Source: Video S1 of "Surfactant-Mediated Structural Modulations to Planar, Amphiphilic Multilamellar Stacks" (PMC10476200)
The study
The authors mix the bilayer-forming phospholipid POPC with one of two micelle-forming zwitterionic surfactants (DDAPS or O-Lyso-PC), dry the mixtures on solid supports, hydrate them mainly with water vapour, and examine their structure by X-ray diffraction and microscopy. There are no cells.

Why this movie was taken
It is the surfactant-free member of a set of nine movies in which dried films are instead put in direct contact with liquid water; the other eight contain POPC with surfactant. POPC was deposited from organic solvent on clean borosilicate glass and dried. Brightfield, inverted microscope, 20x air objective, single panel, no fluorescent dye: grey levels show optical contrast only. The frames have a white scale bar, but its length is not given in the text, nor are the frame interval or the moment of water addition. No clock is printed.

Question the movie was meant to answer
What happens to the appearance of a dried film of POPC alone when it is in contact with bulk liquid water?

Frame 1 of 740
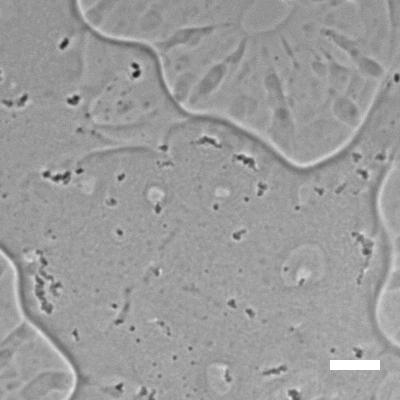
The system is a dried film of one phospholipid, POPC, on glass, with no cells or proteins. POPC has a zwitterionic headgroup and two chains, one of them unsaturated, so at room temperature its bilayers are fluid, and drying typically leaves them as a multilamellar stack. From other work, water enters such a stack between the headgroups and pushes the bilayers apart until hydration and undulation repulsion balance van der Waals attraction. POPC is almost insoluble as monomers, so excess water is expected to swell and reshape the film, often into myelin tubes or vesicles, rather than dissolve it. As the surfactant-free control, this movie asks what bulk water does to POPC alone.

The film is already laterally uneven. Smooth, scalloped edges separate broad domains from a flatter surrounding region, and these probably mark steps in thickness, though brightfield contrast alone cannot say which side is thicker. Spoke-like inclusions radiate around a round patch in the upper domain, perhaps a relic of solvent drying or dewetting. Small dark granules, single or in chains, dot the region between domains; they could be lipid aggregates or contaminants. No myelin tubes or clearly free vesicles are visible, but one frame cannot show whether water has arrived or swelling has begun.

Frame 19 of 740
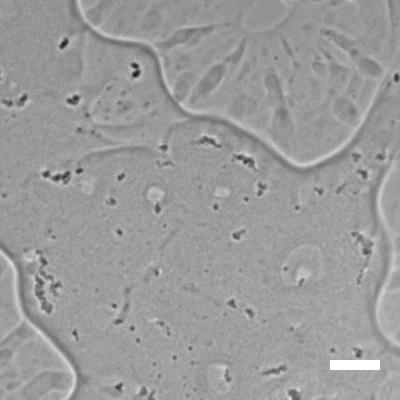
The POPC film did not visibly change over this interval. Its domain edges, the spoke-like inclusions and the pale round patches keep their shape and place, and no myelin tubes or vesicles have grown out of the lipid.

The granules also hold their positions, down to the smallest single ones, with no visible jiggling or drift. Particles this small would be expected to show Brownian motion if they were free in water, so they are probably stuck to the glass or embedded in the lipid. The simplest reading is that bulk water has not yet reached this area, making this a baseline of the dried film. The frames cannot exclude water already lying over a firmly attached film, or slight swelling normal to the glass, which brightfield would barely register. With no known frame interval, this stillness sets no rate for hydration.

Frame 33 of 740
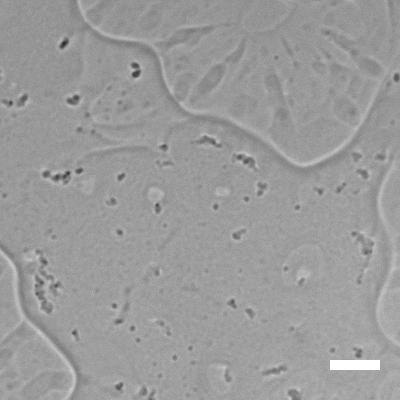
The POPC film again shows no structural response to water: the domain edges, spoke-like inclusions and granule chains of the earlier frame are all still in place, and no myelin tubes or vesicles have emerged. In between, the whole film faded and the domain edges swapped their bright and dark sides, in a few sudden steps separated by steady stretches, before recovering. That fits someone refocusing in steps, as does the final contrast, which settles at only about three quarters of its starting value for granules and texture alike. Wetting could lower contrast by bringing water's refractive index closer to the lipid's, but it would be unlikely to invert the edges and then return every structure unchanged.

The excursion does say something about the material. Most granules lost their darkness along with the film's fine texture, so they probably refract light rather than absorb it, as lipid aggregates would, though other transparent particles remain possible; one granule beside a pale round patch stayed dark. Because the edge shading inverts with focus, it cannot show which side of a domain is thicker.

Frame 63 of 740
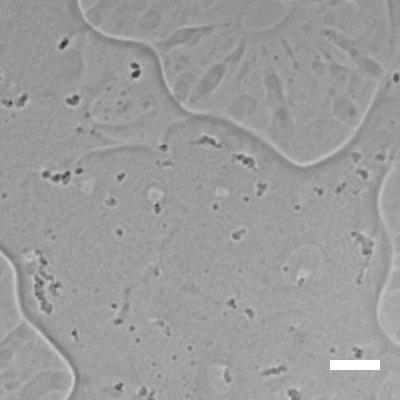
The POPC film stays structurally unchanged through this interval. The domain edges, spoke-like inclusions, pale patches and individual granules remain in place, and even the branched granule cluster beside the lower domain keeps its outline. No lipid has visibly sprouted, spread or detached.

The edge shading and granule contrast also hold steady, with no further fading or reversal. This supports the view that the earlier excursion was a passing focus disturbance rather than the start of hydration, because continuing water uptake would probably not leave both shape and contrast untouched. The scalloped edges neither smooth nor retract, so any flow in the lipid is too slow to see here, or the edges are pinned to the glass. The area is probably still dry or only lightly hydrated from humid air, although changes in bilayer spacing would be far too small to resolve in brightfield.

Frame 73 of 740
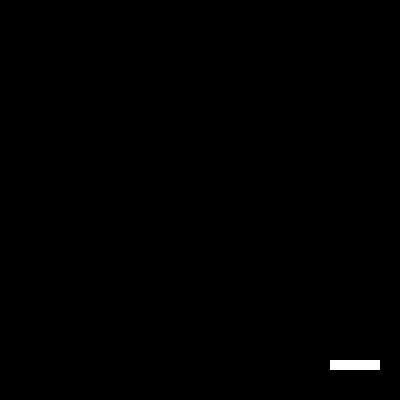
Liquid water has probably reached the POPC film, because the whole area changes at once, within a frame or two of the last still view. The granules lose more than half of their contrast and recover only to about half, the fine texture halves, and the spoke-like inclusions disappear, as expected if water replaces air around the lipid and lowers the refractive-index mismatch. Refocusing may contribute, and a cut in the recording could hide time. In the O-Lyso-PC film of the same set, a still, dry film also changes abruptly across the field and the light dims a few frames later.

The domain boundaries then draw back past granules that stay in place, which focus cannot produce. The upper and lower-left domains shrink and the right-hand one leaves view; the upper edge covers about a third of the scale bar between successive views at first, then slows several-fold by the last lit frames without stopping. A few dark granules sitting on the edges shift or vanish with them, while many larger ones stay attached to the glass. Hydration probably makes the stack fluid enough for its edges to flow; either the domains are lipid retracting, or surrounding lipid is spreading. No myelin tubes are visible. The edges are therefore not permanently pinned, as I had considered.

The current frame is black: the light was lost, perhaps through handling of the sample, so it says nothing about the lipid.

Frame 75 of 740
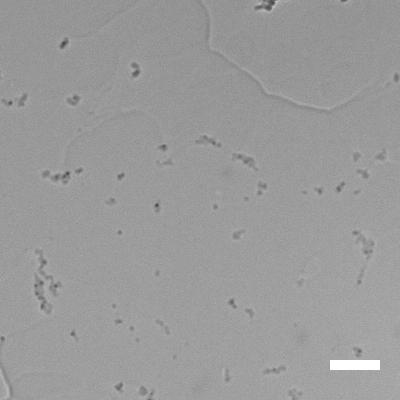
The POPC film keeps relaxing through the dark break. The upper domain is smaller than in the last lit view, its left and lower edges having moved in by about a sixth of the scale bar, roughly the pace they had just slowed to. The retreat therefore did not stop while the light was lost, and the interruption was probably short compared with the relaxation, though its true length is unknown. A remnant of the lower-left domain persists, and the spoke-like inclusions have not returned. Their continued absence favours a real loss of relief or of optical contrast over a passing focus change, though focus could still differ.

The upper domain's edge is angular rather than rounded, and it fades toward a granule at its right end. Another faint line also ends at a granule. Line tension or flow would be expected to round a free edge, so attached granules or the glass probably hold it at points. The faint arcs among the granules may be thin lipid steps or traces of former boundaries. No myelin tubes or free vesicles are visible, so any hydration has so far reshaped the film in its plane.

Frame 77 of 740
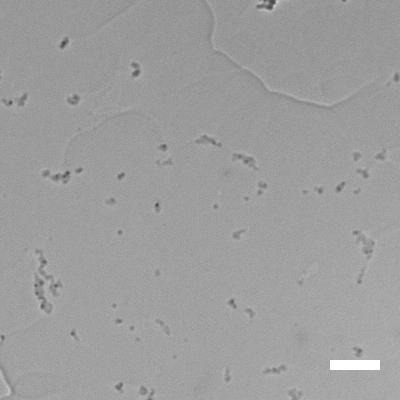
The POPC film is still reorganising slowly in its plane. The upper domain's boundary creeps a little further inward, by similar small amounts along its left, lower and right parts, while neighbouring granules hold their places, so this is real edge motion rather than stage drift. The angular corners move with the edge, which weakens my earlier idea that fixed points hold it there. They may instead reflect uneven drag from the glass. The right end still fades toward its granule, so anchoring there remains possible.

Faint arcs are now easier to see, including one inside the upper domain, one just outside its left edge and a loop beside the lower-left remnant. They are probably thin steps between stacks of different bilayer number, but a slight focus change could have revealed existing ones. Either lipid retreat or spreading of the surrounding film could move the boundary. No myelin tubes or vesicles have emerged.

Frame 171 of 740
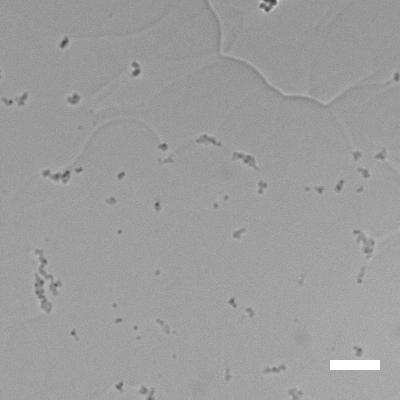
The POPC film is relaxing slowly into a network of linked edges, as expected if its steps carry line tension and the hydrated lipid can flow. One ragged arc rounds into a smooth arch between two granule groups, and the boundary at the upper left now curves into a granule. The upper domain stops shrinking early: its left side and corner move inward a little more until about frame 100, hold still, and then creep slightly back while its straight segments bow. The lower-left remnant leaves view early.

Faint lines now meet several of the upper domain's corners, and one gradually becomes visible from its lowest corner to a granule. This suggests that the corners are mobile junctions between steps pulling on one another, a better explanation than the uneven drag I proposed, and it would let the retreat end at a balance of tensions. The clearer link at the right end supports granules as anchors.

Most large granules stay put, but a few small ones shift, so attachment is not universal; moving edges or fluid lipid may carry them. No myelin tubes or vesicles are visible.

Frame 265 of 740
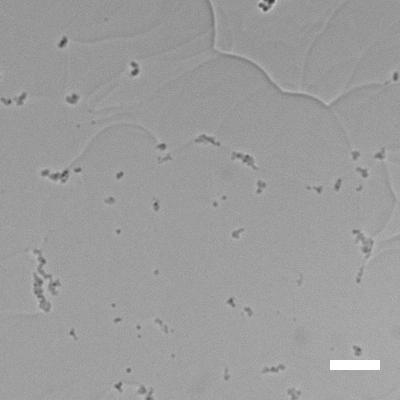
The POPC steps keep straightening under what is probably line tension, and the junctions where they meet shift as they do so. The arch held between two granule groups flattens while its ends stay attached, as expected of a fluid edge shortening between anchors. The upper domain's left corner creeps outward, toward a fan of faint lines, reversing its earlier retreat. The domain is therefore not simply shrinking, and a junction pulled by neighbouring steps explains this better than steady lipid retreat.

At the right, an angular edge moves into view and spans two granule groups, its corner joined to another faint line. The link from the upper domain's lowest corner to its granule and an arc within the domain become clearer. Steps may be bunching into taller ones, though slight refocusing could contribute.

Most granules stay fixed while a few small ones shift, and one appears late near the lower cluster, origin unclear. No myelin tubes or vesicles are visible.

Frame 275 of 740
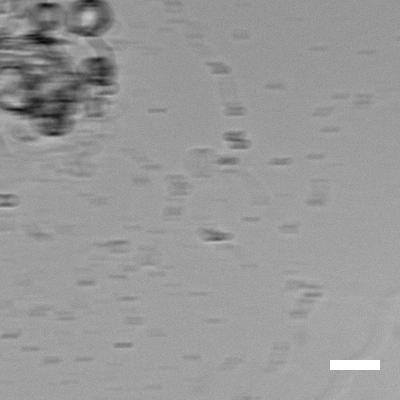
The POPC film itself does not visibly reorganise here; the stage carries new parts of it into view. Steps and granules shift sideways together, and the arch between its two granule groups keeps its shape, so this displacement is not lipid flow.

The newly exposed film beside the branched granule cluster has a strong scalloped edge whose cusps sit on small granules, with smooth arcs bowing between them. That is what a fluid step under line tension would form when pinned at points, and it strengthens the case for granules as anchors, alongside mobile junctions where steps meet.

Farther along, a large clump of dark, rounded bodies with thick rims appears, while granules are streaked by the movement. The clump could be thicker lipid swollen into globules or vesicles, or trapped air bubbles. Its formation was not seen, so it cannot be credited to hydration. My earlier reports of no vesicles therefore apply only to the previous area, not the whole film.

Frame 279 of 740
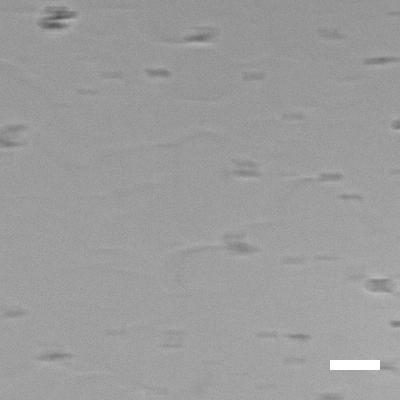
The POPC is present here in thicker, swollen forms as well as flat steps, which shows how unevenly the dried film responds to, or was laid down before, water. With the stage briefly still, the clump resolves into folded, layered material crowded with overlapping rounded bodies. Some have thick dark rims, others are almost as pale as the surroundings, and a few are short, blunt rods. Folds and such varied contrast fit a lipid reservoir budding multilamellar vesicles and perhaps stubby myelin-like tubes, and make trapped air unlikely for the clump as a whole. Small rings also dot the nearby film, so some of the particles I called granules are probably vesicles or droplets.

The stage then carries this region away. The next film is flatter and sparser, with faint curved steps, one ending at a granule, consistent with pinning. Because the place differs, this is not loss of vesicles, and no budding or growth was actually seen.

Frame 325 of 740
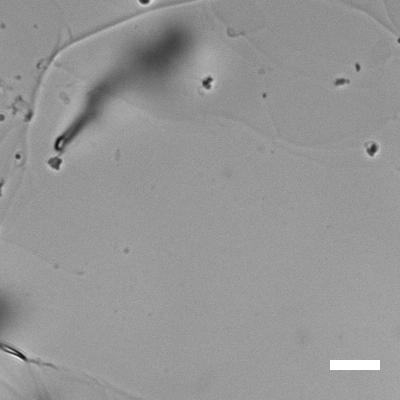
The POPC film in newly visited areas forms closed, rounded compartments, a few thick tubes and at least one structure that leaves the glass, so its reshaping is not only in-plane. The stage carries the view across several places, making this a survey rather than a time course. One early stop shows a clump in which thick, smooth, curved tubes with parallel walls emerge among thick-rimmed globules. These are probably short, stout myelin figures, so the lack of myelin in the first area does not hold everywhere.

Elsewhere, rounded bodies range from barely visible discs to thick-rimmed globules, some crowded like bubbles in a foam, with granules at many junctions. In other work, lipid films in low-salt water form surface-attached buds or foam-like mesophases that precede giant vesicles [PMC12716198]; these compartments could be something similar. Line or membrane tension would give such smooth outlines. The range of contrast probably reflects differing height or bilayer number, so some faint arcs I called steps may be edges of low blisters.

In the last area, a dark strand is sharp beside a granule but blurs along its length, so it probably rises from the surface into the water. It could be a thick myelin tube or rolled lipid sheet, though a contaminating fibre is possible. No growth or swelling was seen.

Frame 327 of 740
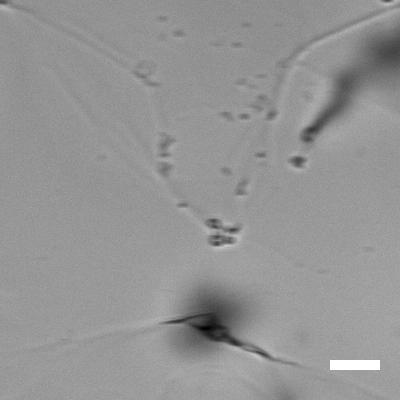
The POPC film carries a second raised structure here, and this one looks continuous with the flat film. The stage has slid sideways, taking the granules and the earlier strand with it, so the contents of the view are newly exposed rather than newly formed. The body is a pleated, partly twisted fold. A broad blur around its sharp core suggests part of it lies well out of the focal plane, and both ends taper into faint lines in the film. That continuity favours lipid that has buckled or rolled up over a contaminating fibre. Phosphatidylcholine multilayers under lateral compression do wrinkle and delaminate into buckles [PMC9733850], and a laterally confined stack that swells could do the same, but drying or tearing could also have made the fold.

Faint steps also run through granules and converge on a compact cluster, again consistent with anchoring.

The earlier strand's lower end has pulled away from its neighbouring granule, roughly doubling the small gap between them. The motion blur runs along the slide whereas the gap opens mainly across it, so blur is unlikely to explain this; a strand flexing or being drawn through the water could.

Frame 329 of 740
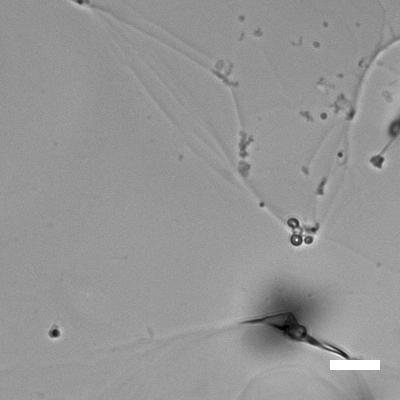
The POPC system did not visibly reorganise at the fold: the fold, granules and steps slid together as the stage moved, and the sharper view now shows how they connect. The compact cluster where steps converge consists partly of smooth, round, thick-rimmed bodies, and a similar one sits within the fold. They are probably multilamellar vesicles or lipid globules, since tension rounds fluid lipid, though oil or air droplets would look alike. Several of the anchors I called granules may therefore be lipid, alongside irregular aggregates.

A fan of faint, nearly straight lines spreads from a granule at the upper left, as expected of steps or pleats drawn taut between attachment points.

The raised strand ends in a dark, rounded body joined to its granule by a thin, straight thread, so it is tethered rather than loose, as I had suggested. Its end again lies farther from the granule. A fluid membrane tether could stretch like this under flow, but a fibre remains possible, and blur may have hidden the thread earlier.

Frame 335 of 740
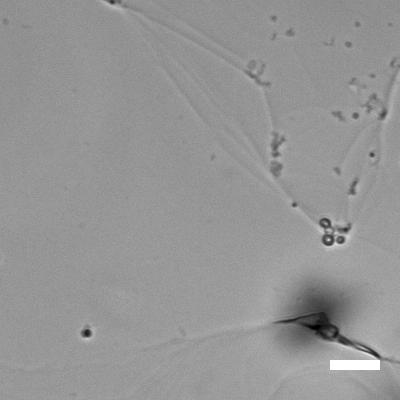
The POPC film holds its shape here, apart from the tethered strand, which keeps pulling away. The fold, its rounded inclusion, the thick-rimmed bodies and the fan of taut lines stay put at first, then slide together as the stage moves, with their spacing unchanged. The fold's out-of-focus part shifts with its sharp core rather than swaying, so the raised lipid is probably stiff or held at several points. The fold's lower end now continues as a thin line beyond the part the scale bar had covered, which strengthens the case for a ridge rooted in the film at both ends rather than a loose fibre.

While the stage is still, the strand's dark end moves steadily farther from its granule, the gap widening by about half again to roughly three fifths of the scale bar, and neighbouring granules do not move. Stage motion and its blur therefore cannot explain the separation. The thread between them stays straight as it lengthens, as a fluid lipid tether would when slow water flow or tension in the raised strand draws it out. The strand then leaves view, so its fate is unknown. No budding or growth of tubes is visible.

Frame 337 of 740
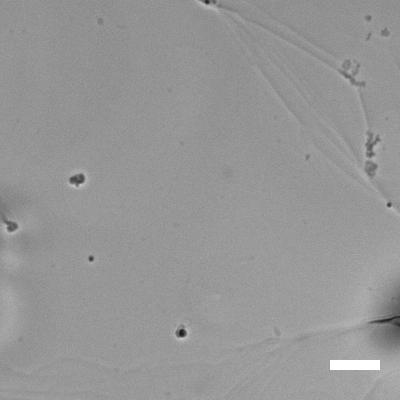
The POPC film keeps its structure here while the stage continues to slide in the same direction. The fold, granules and fan of taut lines move together by the same distance and stop without distortion, so the flat lipid and the visible end of the fold stay firmly held on the glass and do not lag or sway. The fold's near end continues into a faint line that joins gently wavy ones farther out, consistent with a ridge rooted in pleats or steps of the surrounding stack.

At the leading side of the view, opposite the side where the tethered strand was lost, a dark, rounded body comes in with a tail that blurs away from it, amid hazy patches. It cannot be the same strand, which has been carried farther out of view, so it is probably another raised strand or fold reaching out of the focal plane. This place therefore holds several raised structures, as expected if swelling or drying has buckled the stack at many points, although none was seen to form. A compact granule clump and a small dark granule also enter beside it. No tube or vesicle growth is visible.

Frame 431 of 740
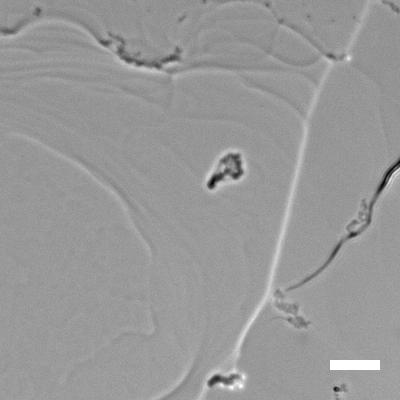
The POPC film's raised strand relaxes here as a line sweeping the film slips off the place that held it. The stage first rests, then carries the view along a thick, branched, knotted strand and stops where that strand ends. There a dark, bowed strand runs between two fixed aggregates, and a bright line kinks at the lower one. The bow first deepens, then shallows as its dark outline weakens and narrows.

Meanwhile the bright line is not static: between the two lower aggregates it creeps away from the strand, and in the last few frames it comes off the strand's aggregate. At that moment the aggregate abruptly loses most of its dark and bright contrast, and the bow collapses to a nearly straight thread, its tip fading beside the aggregate. The line stays sharp and other aggregates are unchanged, so focus cannot explain this. The line may be an advancing water edge or a lipid boundary, held at particles and then freed; its release probably relieves a force or supplies water there. Such easy bending argues against a rigid fibre. The strand is probably a rolled or folded sheet.

A kinked step near the granule chain smooths into an arc ending on the bright line, which bends at that junction, again consistent with coupled tensions. No myelin tubes grow.

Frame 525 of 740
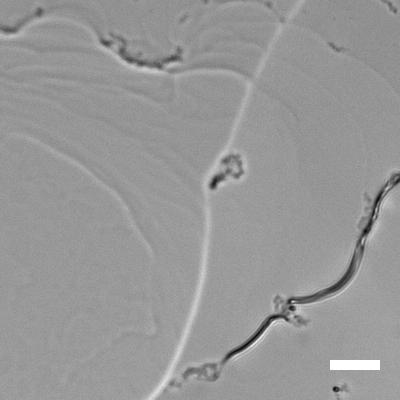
The front is now sweeping steadily through the POPC film, most likely because water is advancing over or into it. Particles hold it and then let it go: it draws away from the strand, leaves the lower aggregate, then bends where the central aggregate catches it. Each aggregate loses dark or bright contrast only as the front passes, the lower one within a couple of frames, and steps fade there too, while the granule chain still ahead is unchanged. That local timing fits water filling gaps and lowering the refractive-index mismatch, as probably happened across the first area. A spreading or retreating lipid edge remains possible.

Behind the front, the strand straightens fully, reconnects to its aggregate, darkens and bows again. Its bow rises, eases and rises once more, ending about as deep as the deepest seen before, and internal lines appear. The bow is therefore slack being stored and released rather than proof of new length; swelling may still feed it.

Faint threads trail from the strand's aggregate toward the receding front. They merge into one whose far end meets the front until the lower aggregate is crossed, and it is then strung between the two aggregates and thickens into a second strand. Lipid drawn out or left behind by the front explains this better than a free myelin tip growing, though growth along an existing seam is possible.

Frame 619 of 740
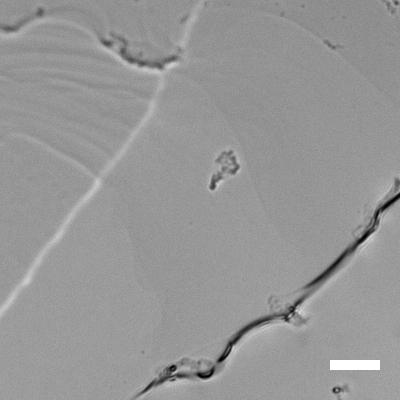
The front keeps advancing through the POPC film, probably as liquid water moves in. It lingers at the central aggregate, slips free with a faster sweep of its lower part, then reaches the granule chain and kinks there, as a pinned contact line or lipid edge would. Steps stay crisp ahead of it, but some continue behind as much fainter lines, and the crossed aggregate pales to less than half its earlier contrast. That suggests water covers the relief and lowers its refractive-index contrast rather than erasing it, although water entering the stack is not excluded.

Behind the front, the strand's bow first deepens a little and splits into parallel lines, then straightens by more than half. Its middle then turns broad and pale before darkening again while neighbouring aggregates stay sharp, probably a rolled or pleated ribbon twisting or lifting between anchors. Beyond the lower aggregate, a thin thread becomes a dark, knotted extension; lipid gathering along a seam could do this as readily as myelin growth.

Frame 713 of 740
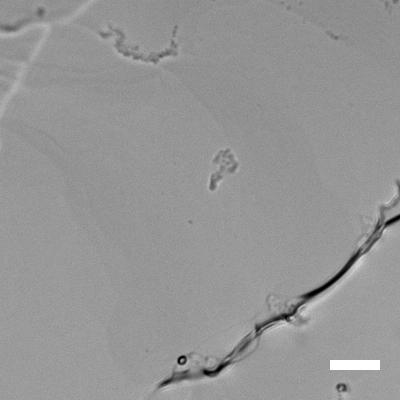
The front keeps advancing through the POPC film and is no longer held by the granule chain. Its kink slides along the chain to the far end, leaving the crossed granules pale and in place and the fine parallel steps almost invisible, which still fits water arriving. One faint step behind the front shifts the same way, so the lipid there remains mobile. This weakens my idea of water merely masking a fixed relief.

The strand bows again between anchors. Its lower stretch opens into parallel lines and a thin-walled loop, while its upper part peels away from an aggregate and forks. These changes suggest a multilayered ribbon or bundle whose layers separate as water enters, rather than a solid fibre.

Beside the lower aggregate, a dark granule becomes a thick-rimmed round body, probably a multilamellar vesicle rounding up, though it may have rotated or refocused. Pale discs appear near the strand's tip, then vanish; they could be thin-walled vesicles. The tip itself shortens, arguing against steady myelin growth.

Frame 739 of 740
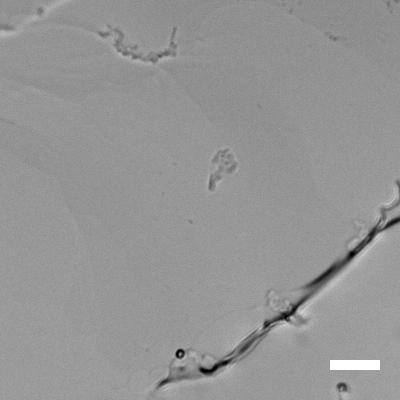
The POPC strand tightens late in this interval while the front leaves most of the view. The strand's bow first eases gradually; then, in the last few frames, it becomes nearly straight, its middle turns broad and pale, and the bend below the aggregate flattens. The same broadening happened once before, so a pleated ribbon probably stores slack and twists or lifts as tension changes. The lower loop narrows too, so its opening was at least partly reversible, which weakens my reading that water was separating the layers.

Beside the lower aggregate, the thick-rimmed body shifts away from the strand while another round body stays put. Thin-walled outlines lie between it and the strand, perhaps a membrane connection.

The front's lower arm sweeps off the granule chain, its kink leaves view, and a straighter segment remains. Faint steps persist behind it, so hydration has not erased the layering. POPC here ends folded, stepped and mobile, without visible dissolution or sustained myelin growth.

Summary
Dried POPC forms a stack of fluid bilayers that water can enter between the headgroups; because POPC barely dissolves, the stack should swell and reshape rather than disperse. Frame interval is unknown, so times are frame numbers. Through frame 63 the film kept its scalloped domains and spoke-like inclusions, apart from stepwise refocusing (about 20–33). Between 63 and 65 the whole area changed at once: granules lost more than half their contrast and the inclusions vanished, probably because water arrived. Domain edges then moved past fixed granules, slowing through a black interruption (73) and stopping by about 100. To frame 265 edges straightened and their junctions shifted, as steps under line tension would, with many granules acting as anchors. From about 270 to 375 the stage surveyed other areas, revealing rounded bodies, short thick tubes, folds and a strand on a lengthening tether; none was seen to form. In the last area (about 377–739) a front, probably advancing water, swept the film while a ribbon-like strand bowed, straightened and twisted repeatedly and a second strand appeared. Faint steps survived behind the front.

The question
The movie answers this partly. On contact with water, POPC alone abruptly loses relief and contrast (63–65), its edges flow and straighten (65–265), and raised lipid remains mobile (329–333, 377–739). The watched areas show no visible dissolution, wholesale break-up into vesicles or sustained myelin growth; the last ends stepped and folded (739). The contrast with surfactant is plain in two companion films, 1:1 POPC:DDAPS and 1:1 POPC:O-Lyso-PC, where a still, stepped film gives way within a few frames to a field of small globules. Myelin-like tubes and globules do occur elsewhere in the POPC film (277–317), but without earlier views they cannot be credited to water. Water arrival is inferred, not marked, and a recording cut or refocusing could contribute to the sudden change. A spreading lipid edge could mimic the late front. Brightfield cannot measure bilayer spacing.

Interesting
1. Steps meet at moving junctions, and one domain corner first retreated, stopped near frame 100, then crept outward (77–265). This could mean steps of different bilayer number pull on one another like a foam network. Moderately sure. Interference or atomic force microscopy could measure step heights, and junction angles would test a tension balance.

2. The strand's bow collapsed from about three fifths of the scale bar to nothing (389–445), returned to that depth by 525, and straightened again by 591. It may be a pleated multilayer ribbon that stores slack, rather than a growing myelin tube. Moderately sure of lipid, less of its structure; a fibre coated with lipid is possible. Confocal sections with a lipid dye, plus polarised light, would show layering and twist.

3. The front is held at aggregates, slips free and leaves each paler as it passes, sometimes within two frames (427–429, 481–483); the strand's bow was already easing and collapsed around the first release. It may be a pinned water contact line, or a lipid edge; low confidence in which. A water-soluble dye alongside a lipid dye, with timed water addition, would separate them.

